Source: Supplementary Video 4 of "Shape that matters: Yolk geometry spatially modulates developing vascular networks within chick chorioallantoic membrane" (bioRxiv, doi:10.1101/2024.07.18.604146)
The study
The authors culture the whole contents of fertilised chicken eggs (Dekalb white) outside the shell, in transparent silicone (PDMS) containers of different shapes, and ask whether container shape affects the yolk and the blood vessels of the developing chorioallantoic membrane (CAM).

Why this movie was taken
It shows the shape-shifting prototype working with a live embryo inside. Pneumatic cylinders push PMMA (clear plastic) blocks against a round container to compress it towards a square. In the paper's experiment the embryo is at day 4 of development, the square is held for one hour, and the container is then returned to a circle. Single panel, colour camera, no fluorescent marker; the paper calls the yellow mass the yolk and the vessels on it the CAM vasculature. No clock or scale bar is visible in the frames supplied. Playback speed, and how much of the actuation cycle is included, are not stated.

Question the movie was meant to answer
What happens to the egg contents, the yolk outline and the vessels on it when the container shape is changed?

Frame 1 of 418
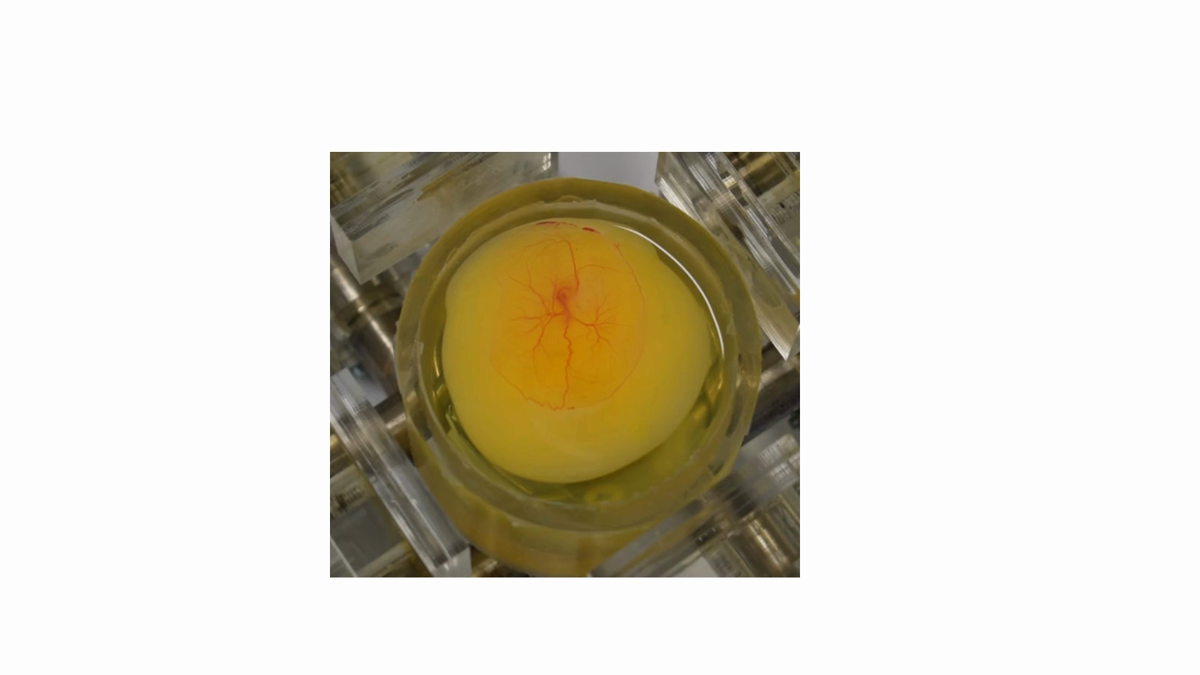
A living chick embryo, at day 4 in the paper's experiment, lies on its yolk with its blood-filled vessels not yet challenged by the squeeze. Haemoglobin in the blood makes the vessels visible: trees branch to both sides of the small curled embryo, single trunks run along its axis, and a thin marginal vessel encircles the network. That layout matches the vitelline circulation of the yolk sac, with paired lateral vessels, axial veins and the sinus terminalis. In chick embryos generally, the heart drives blood out through this bed to collect yolk nutrients and exchange gas, while at day 4 the allantois is only a small vesicle that has not yet spread over the yolk sac (PMC7926796). So what the paper calls CAM vasculature is probably mostly yolk sac vessels here. Short, darker stretches already mark the marginal vessel at the yolk edge nearest the embryo.

The yolk is a soft, fluid-filled body held by the vitelline membrane and the spreading yolk sac, and it rests in albumen, which fills the gap along part of the wall. The container is still nearly round, but the yolk is already uneven, with a small hollow beside one shoulder and a broad corner opposite it. The experiment will test whether wall force passes through the albumen to reshape the yolk, and whether the vessels on it are stretched, displaced or simply carried along.

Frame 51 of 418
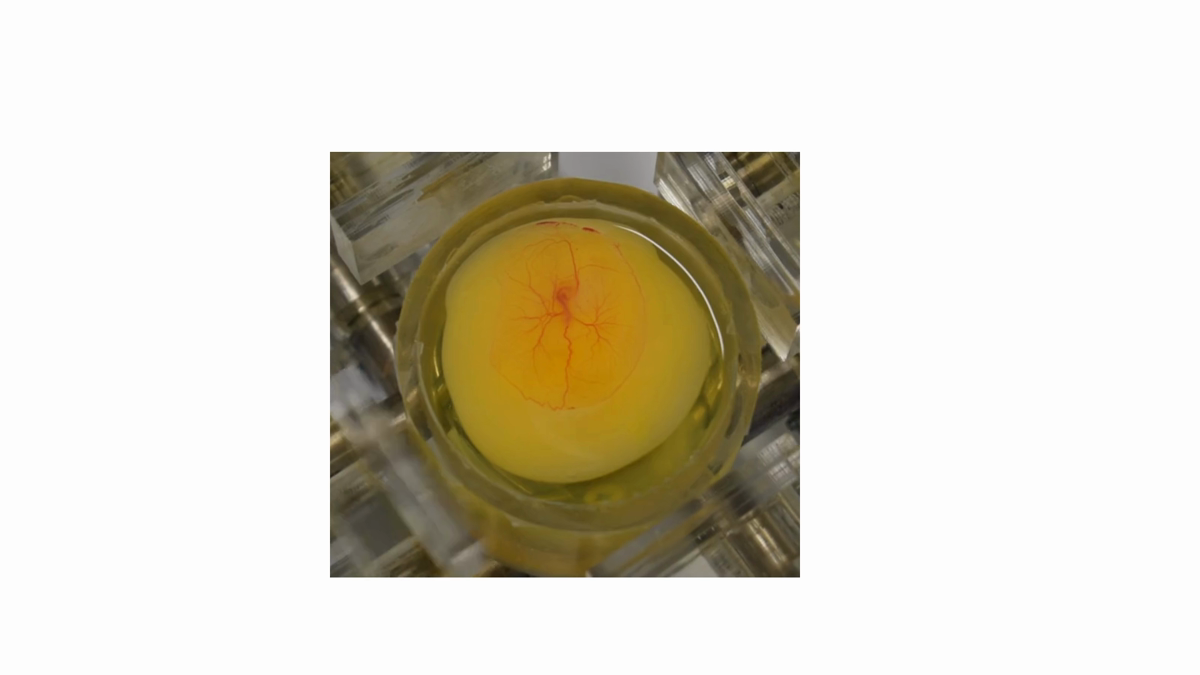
The egg contents have not yet responded: the yolk keeps its outline, and the embryo, its lateral vessel trees, the axial trunks and the marginal vessel stay in the same arrangement. The mechanical challenge is only now beginning. One plastic block is blurred by its own motion as it advances on the container, while the wall is still round, so little or no force has reached the albumen.

This still stretch is a useful baseline. Neither the yolk nor the vascular bed drifts or changes shape by itself at this scale, so a later shift that coincides with wall movement can reasonably be put down to the squeeze. The vessels remain filled with blood, but the heartbeat and flow cannot be judged at this magnification. Because the block is moving fast enough to blur, the first response will probably be passive, with albumen displaced and the yolk pushed or deformed, rather than vessel growth or remodelling, which takes hours or longer.

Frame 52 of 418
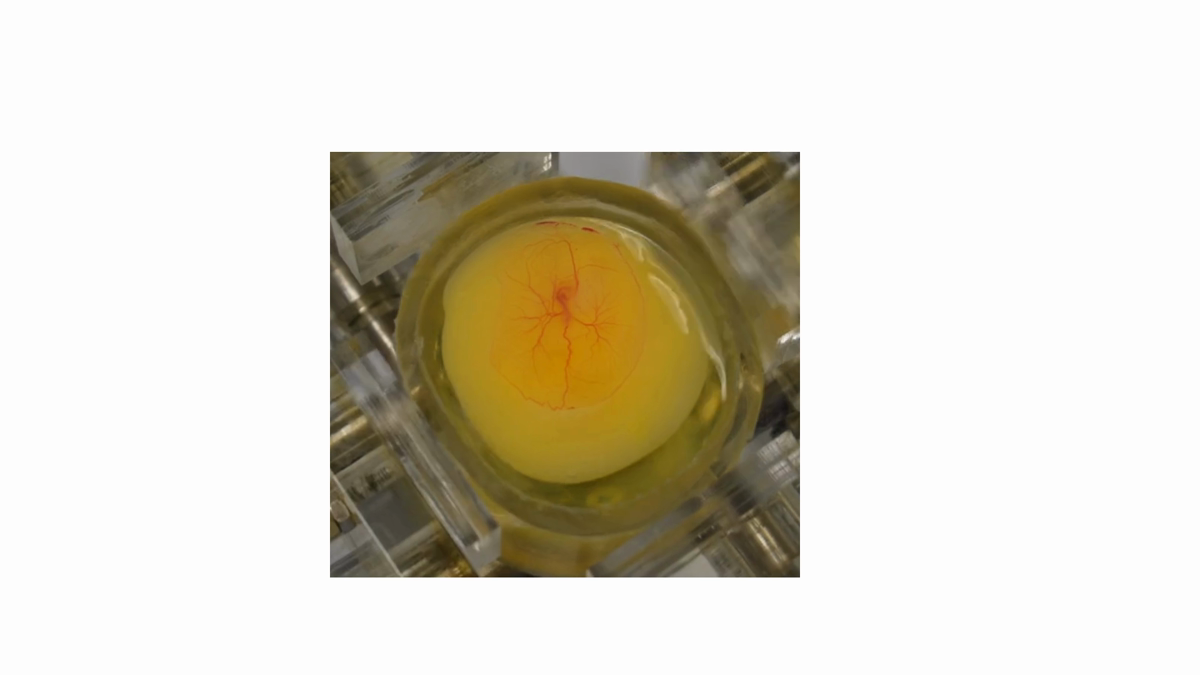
The first part of the squeeze already reaches the yolk's flank, while the embryo and its vessels have barely moved. One block has arrived and its opposite partner is still blurred by motion, so the wall is flattening on two sides. The yolk flank beside the arrived block changes from a curve to a nearly straight line, its margin lying up to about 7% of the yolk radius farther in. The albumen surface beside the opposite flank goes from smooth to uneven, as its broken reflection shows, and refraction there blurs the yolk edge, so the indentation could be somewhat exaggerated.

The embryo, lateral vessel trees and axial trunks shift by only about 0.1% of the yolk width and keep their spacing. Albumen is nearly incompressible but flows, so it is probably being pushed out of the narrowing gaps toward the free surface and the unpressed sides, passing some of the push to the yolk edge first. The centre of the yolk surface may simply lag, since the change is one frame old. The vessels stay visibly blood-filled, with no local blanching, though this says little about flow.

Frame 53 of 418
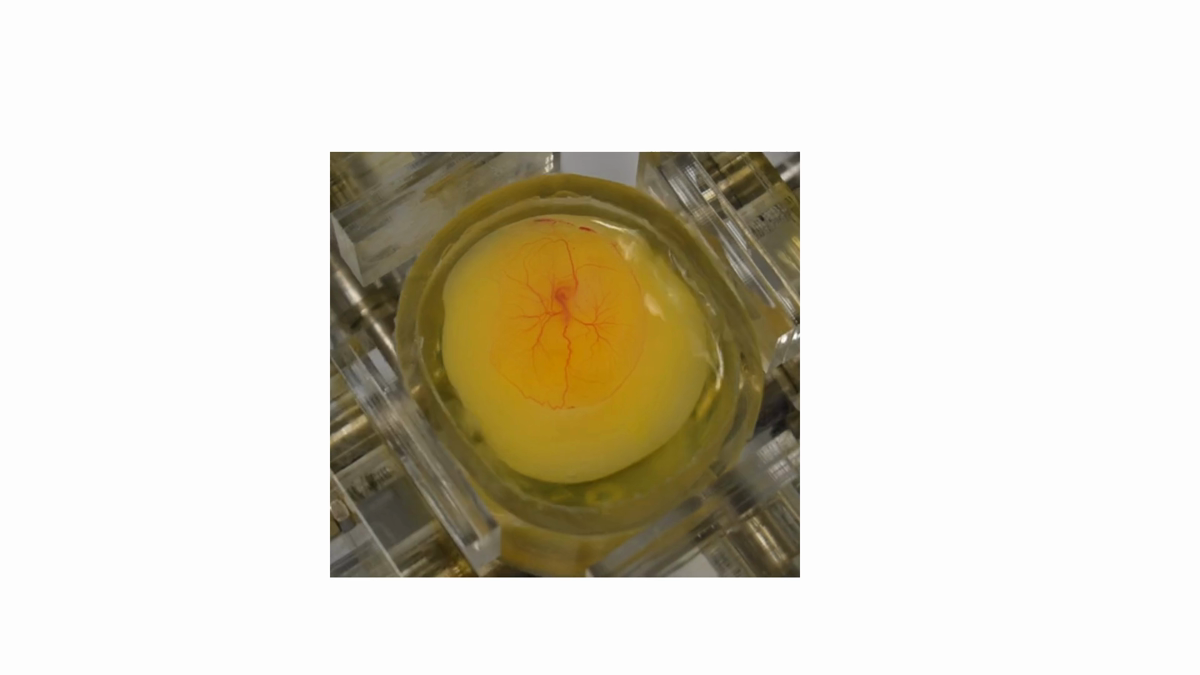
The yolk is now pinched between the first pair of blocks, and the vascular bed starts to move as a unit. The block that was blurred at frame 52 is sharp against the wall, so that frame caught the compression still under way on that side. Both yolk flanks facing the pair lie farther in than before the squeeze, so the yolk looks about 6% narrower between them, although the broken albumen surface makes those edges uncertain. Across the other diagonal the yolk is, if anything, slightly wider, as expected when a nearly incompressible body gives way sideways.

The albumen's smooth highlights have broken into short, uneven patches beside the newly pressed wall, and irregularities also appear along the opposite yolk margin. The fluid is therefore moving around the yolk, probably as a surface ripple as it leaves the narrowing gap. The embryo and its vessels shift together by about 0.5% of the yolk width and keep their spacing to about 1%, with no visible kinking or blanching. Bulging in depth is also likely, but this top view would miss it.

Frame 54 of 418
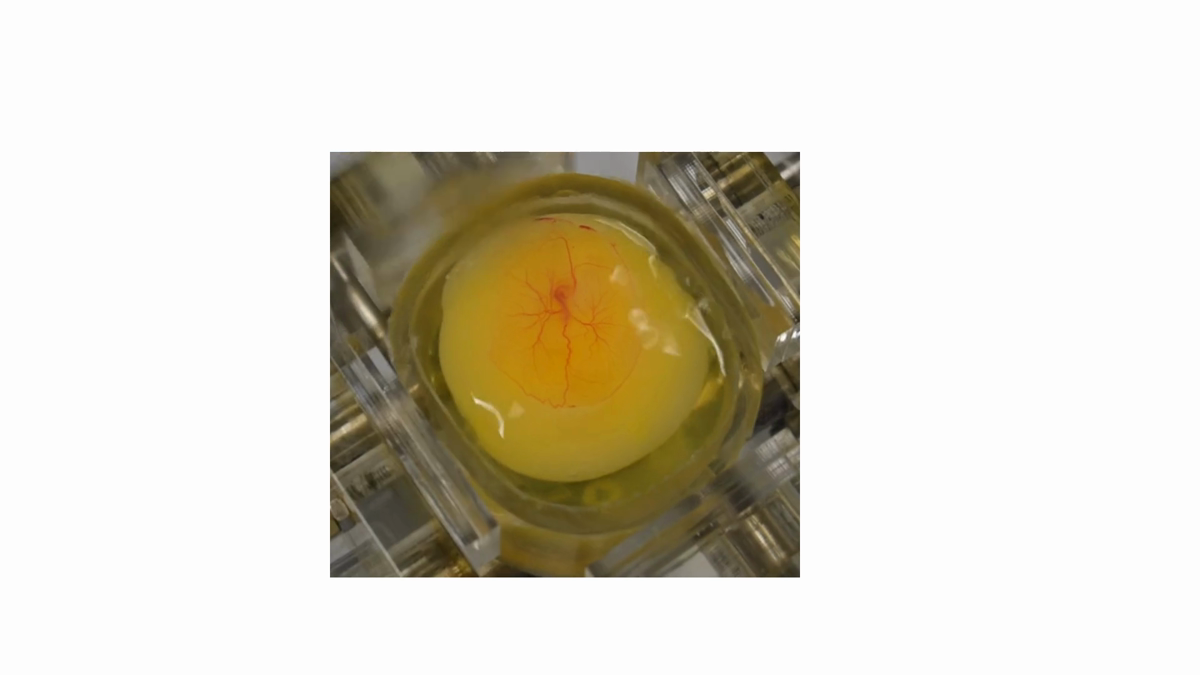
The squeeze now carries the embryo and its vascular bed sideways, while the pinched yolk margin begins to recoil. Another block, at right angles to the pair already pressing, is blurred in motion; the wall beside it is flattening, and the container bulges slightly where two pressed sides meet. The embryo and its vessels together shift toward this incoming block, reaching about 1% of the yolk width from where they began. Surface ripples now extend over the yolk on both flanks, so a thin fluid film, probably albumen, is being driven across it.

The yolk margin that looked flattened beside the first pressed wall is now rounder and slightly farther out. This is probably elastic recoil of the membrane-bound yolk, or yolk shifting as albumen redistributes, though refraction through the ripple could exaggerate it. The lateral trees keep their branching, but the bed looks skewed by a few per cent. A tilted fluid surface would distort the view in the same way, so I cannot call this tissue strain. The vessels remain blood-filled.

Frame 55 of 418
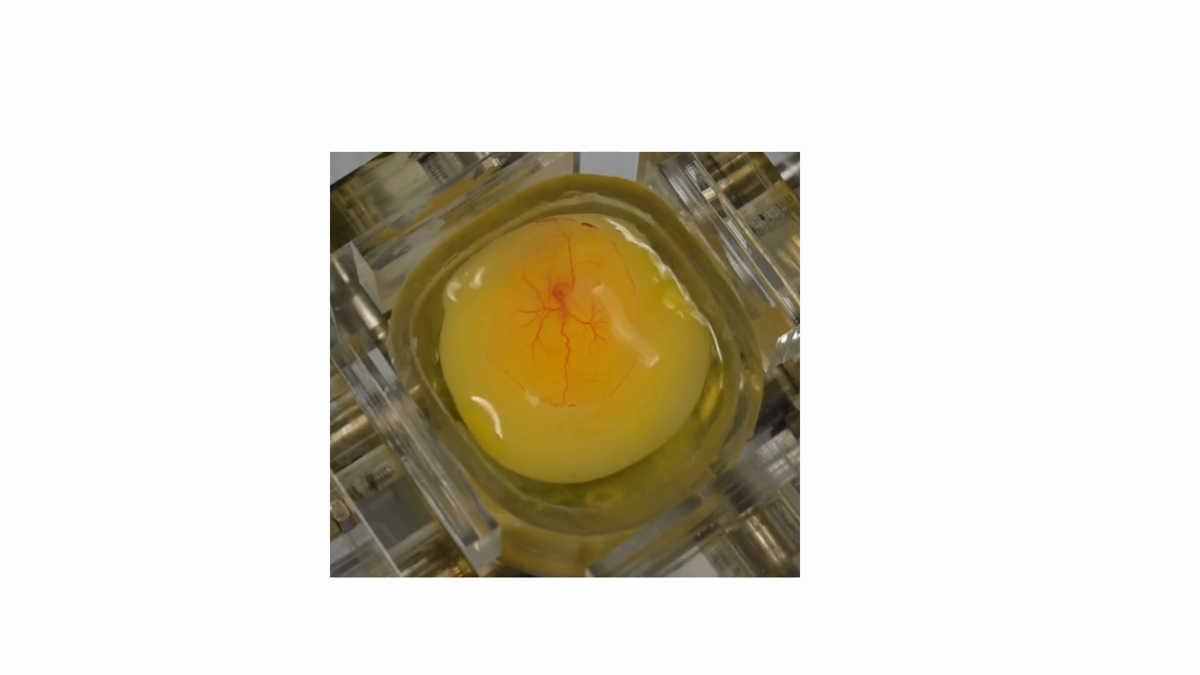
The vascular bed is being carried farther as the third stroke of the squeeze ends, so the embryo is riding on a yolk surface in motion. The block that was moving at frame 54 has stopped its fast stroke, and the wall is now a rounded square. The embryo and its main vessels lie about 2% of the yolk width from where they began, displaced toward that block, and the dark marginal segments near the embryo have moved the same way. The yolk contents are probably sloshing inside their flexible envelope, although the moving fluid film could add some apparent displacement.

The yolk edge has regained most of the width lost in the first pinch, and its shape is not yet final. The finer branches on one side of the embryo look slightly drawn in, and the bed as a whole looks skewed by about 5%, but ripples cross it at this moment, so refraction could produce both. The major vessels remain blood-filled and unkinked. Ripples persist along one flank and a new disturbance appears beside the newly pressed wall, so neither fluid nor yolk has settled.

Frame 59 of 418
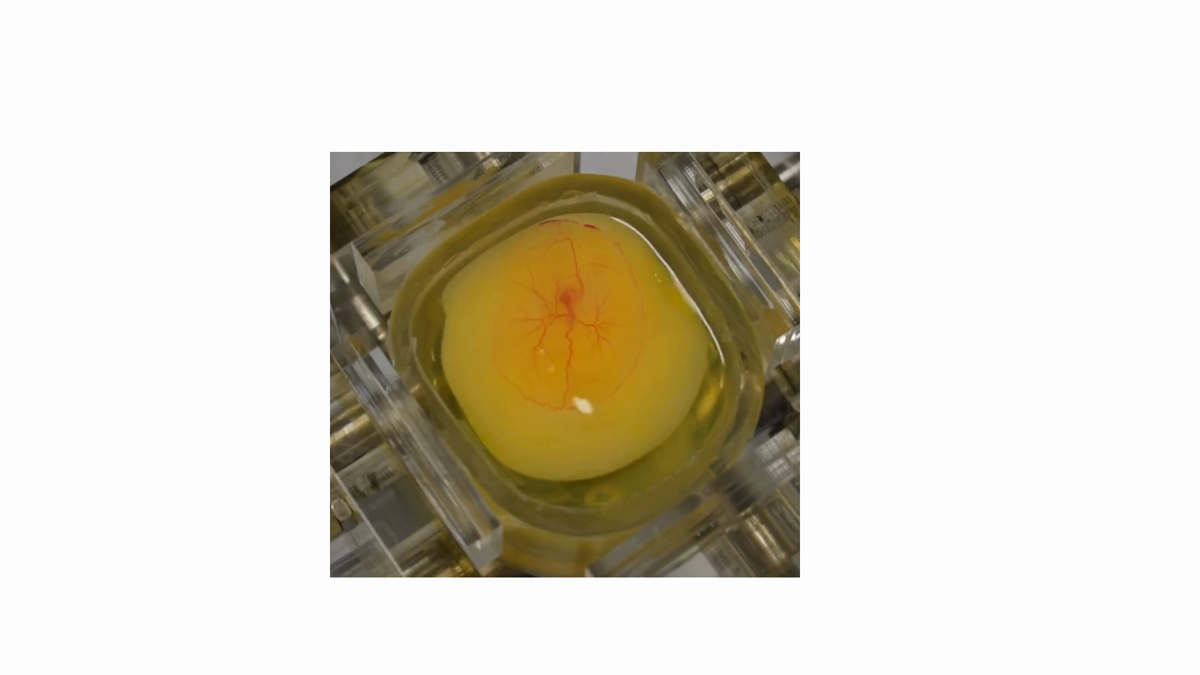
The embryo and its vessels swing back as the yolk takes on a blunter, four-cornered outline. Over these four frames the embryo returns past its starting place to the other side, a swing of about 4% of the yolk width, while the rest of the bed swings less. A fast reversal of this kind is what a soft body sloshing in fluid would do, and shifting refraction may enlarge it. The yolk flank beside the last-moved block has straightened, its margin about 5% of the yolk radius farther in than before the squeeze, and the flank beside the first block has moved in again. The hollow beside one shoulder was there before the squeeze.

Most ripple reflections have gone, but a bright one still crosses the foot of the long axial trunk, and fluid is pooled beside one pressed wall, so the albumen is still moving. The lateral trees can be seen more fully as the glare leaves them, and their branches keep the same order. The bed looks about 3% narrower from side to side than at the start, which may be real crowding by the pressed flanks or the view through uneven fluid. The vessels remain blood-filled; flow cannot be judged.

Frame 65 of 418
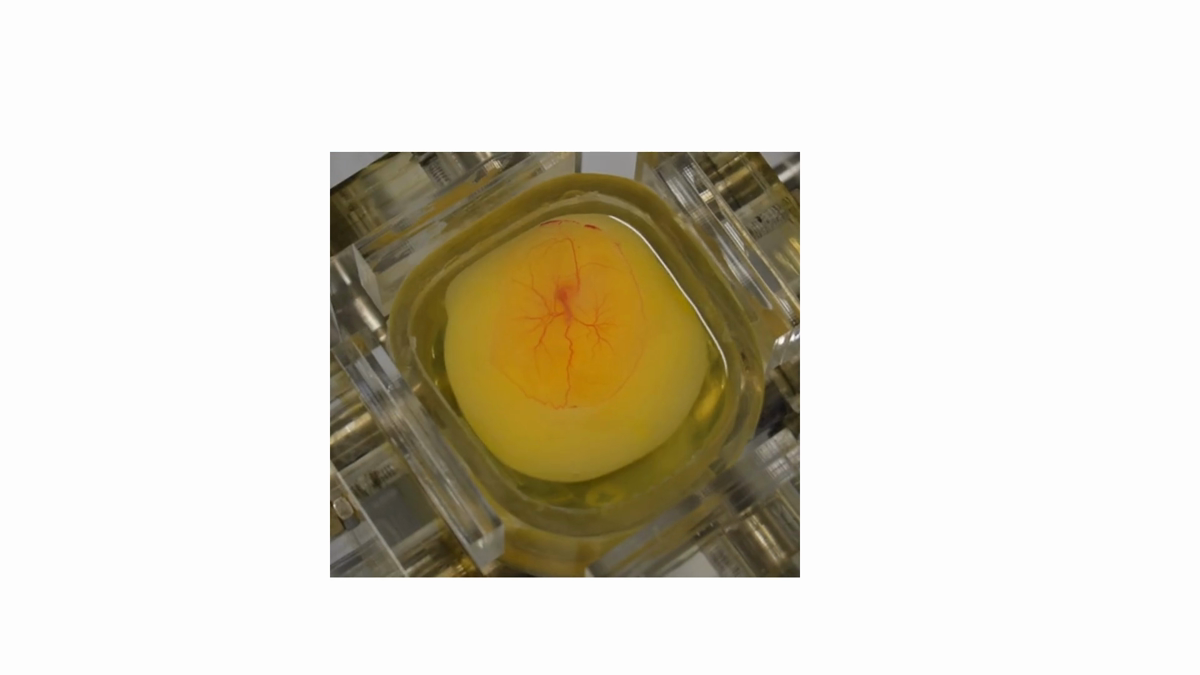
The embryo and its vessels settle back near their starting place as the sloshing dies down, while the container goes on closing slowly. The embryo drifts back by about 1% of the yolk width, a smaller swing than the last. Meanwhile the pressing blocks creep inward by roughly another 1% of the yolk width, so the squeeze is slow at its end rather than finished. The yolk keeps its blunt corners and straight flanks. The last bright disturbance on the yolk clears almost at once, and the fluid's edge along one pressed wall then smooths more slowly from a wavy line to a clean one. As the yolk shape outlasts the ripples, it is probably held by steady confinement through the albumen rather than by fluid motion.

The lateral branches still lie slightly closer to the long axial trunk, the bed being about 2.5% narrower from side to side than before the squeeze with almost no change along the embryo's axis. This persists after the glare lifts, so it is probably a small passive crowding, though fluid still pooled over one flank could contribute. No vessel visibly ruptures or blanches.

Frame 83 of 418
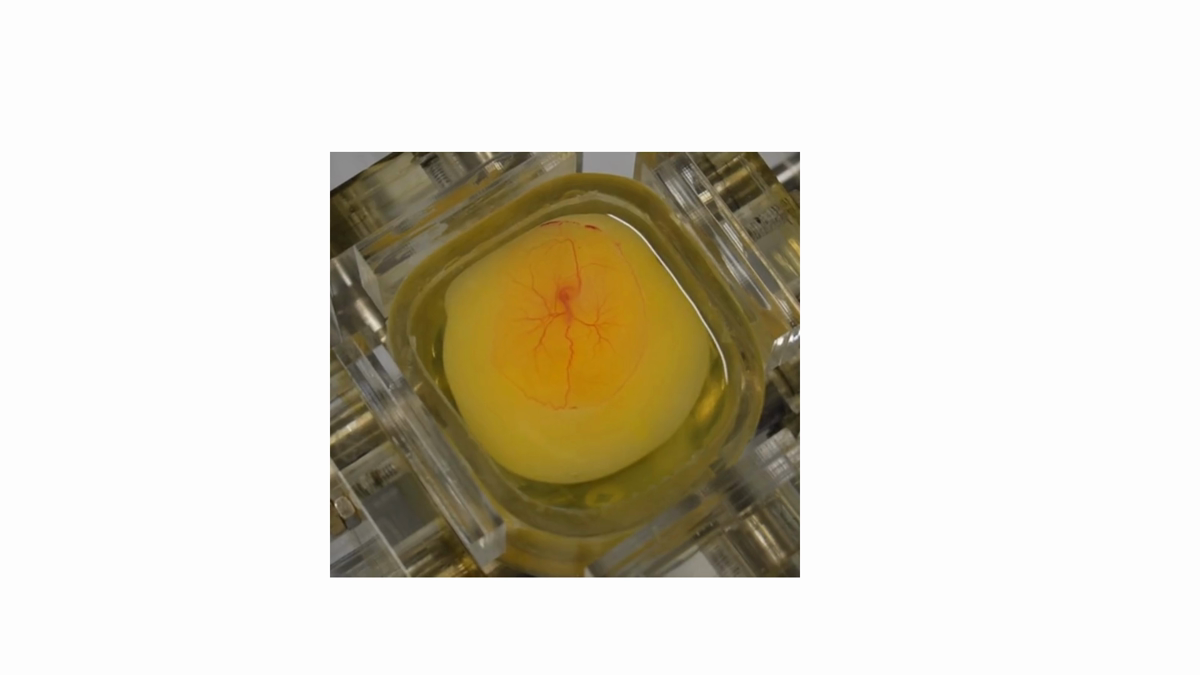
The egg contents are close to rest, but they are still following a container that closes very slowly. The pressing blocks advance by about 0.5% of the yolk width over this interval, and the yolk keeps its blunt corners and straightened flanks with no renewed ripples in the albumen. The yolk margin eases outward by about 1% of the yolk width at the corner opposite the hollowed shoulder, partly because fluid drains from its edge. Most of the reshaping was therefore fast and passive, followed by a slow tail. The yolk does not spring back or fill the corners, where albumen still separates it from the wall.

The embryo and its vessels show only a faint last sway, under 1% of the yolk width, and remain blood-filled. The side-to-side narrowing of the bed eases from about 2.5% to about 1.3% as the fluid clears. Such quick, partial recovery fits a passive shift or an optical effect, not active vascular change, and growth or remodelling would probably need far longer to appear.

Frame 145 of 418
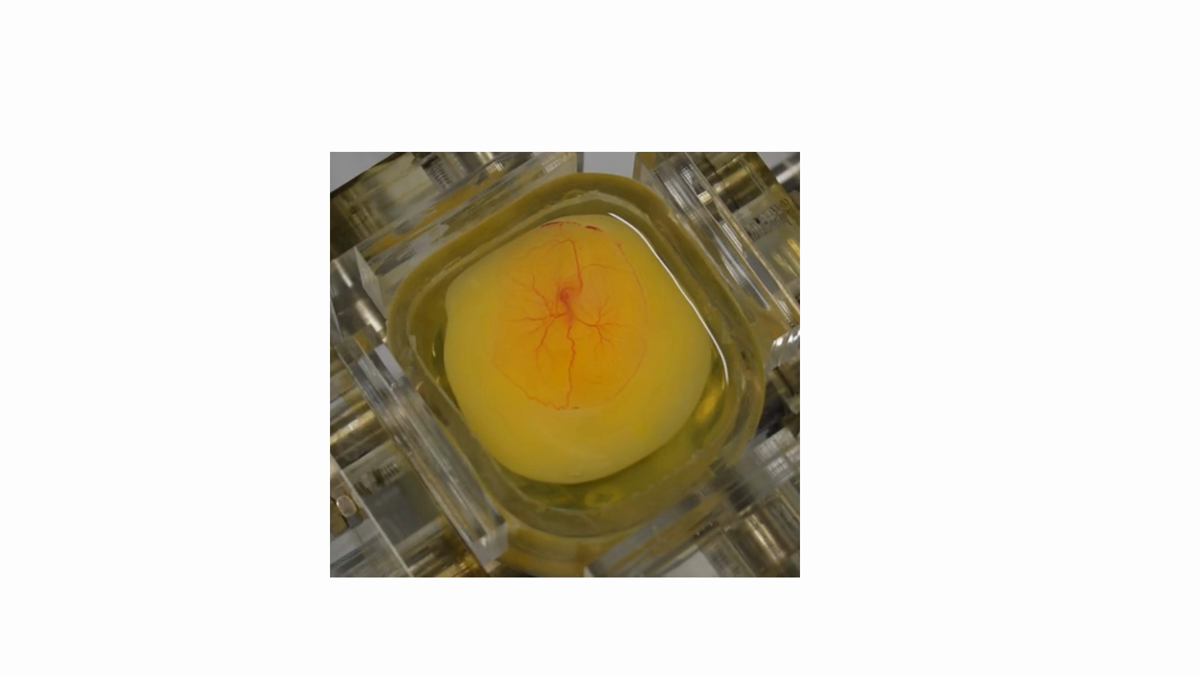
The egg contents creep slightly while the container finishes closing. The pressing blocks advance by another 0.5 to 1% of the yolk width and come to a halt late in this interval. The embryo, lateral trees, axial trunks and marginal vessel drift together by about 0.5% of the yolk width, away from the hollowed shoulder and toward the opposite corner, while the yolk keeps its blunt corners, straightened flanks and small hollow. The yolk is probably being nudged along by albumen as the last of the pressing spreads unevenly around it. The real time covered is unknown, so the rate of this creep cannot be given.

The bed moves almost as a rigid sheet: its spacing changes by only a few tenths of a per cent, and its vessels stay blood-filled and unkinked. The final closing therefore produces no progressive stretch, blanching or bleeding at this magnification. Heartbeat and flow remain unresolved, so this shows that the vascular layout tolerates the squeeze, not that perfusion is normal.

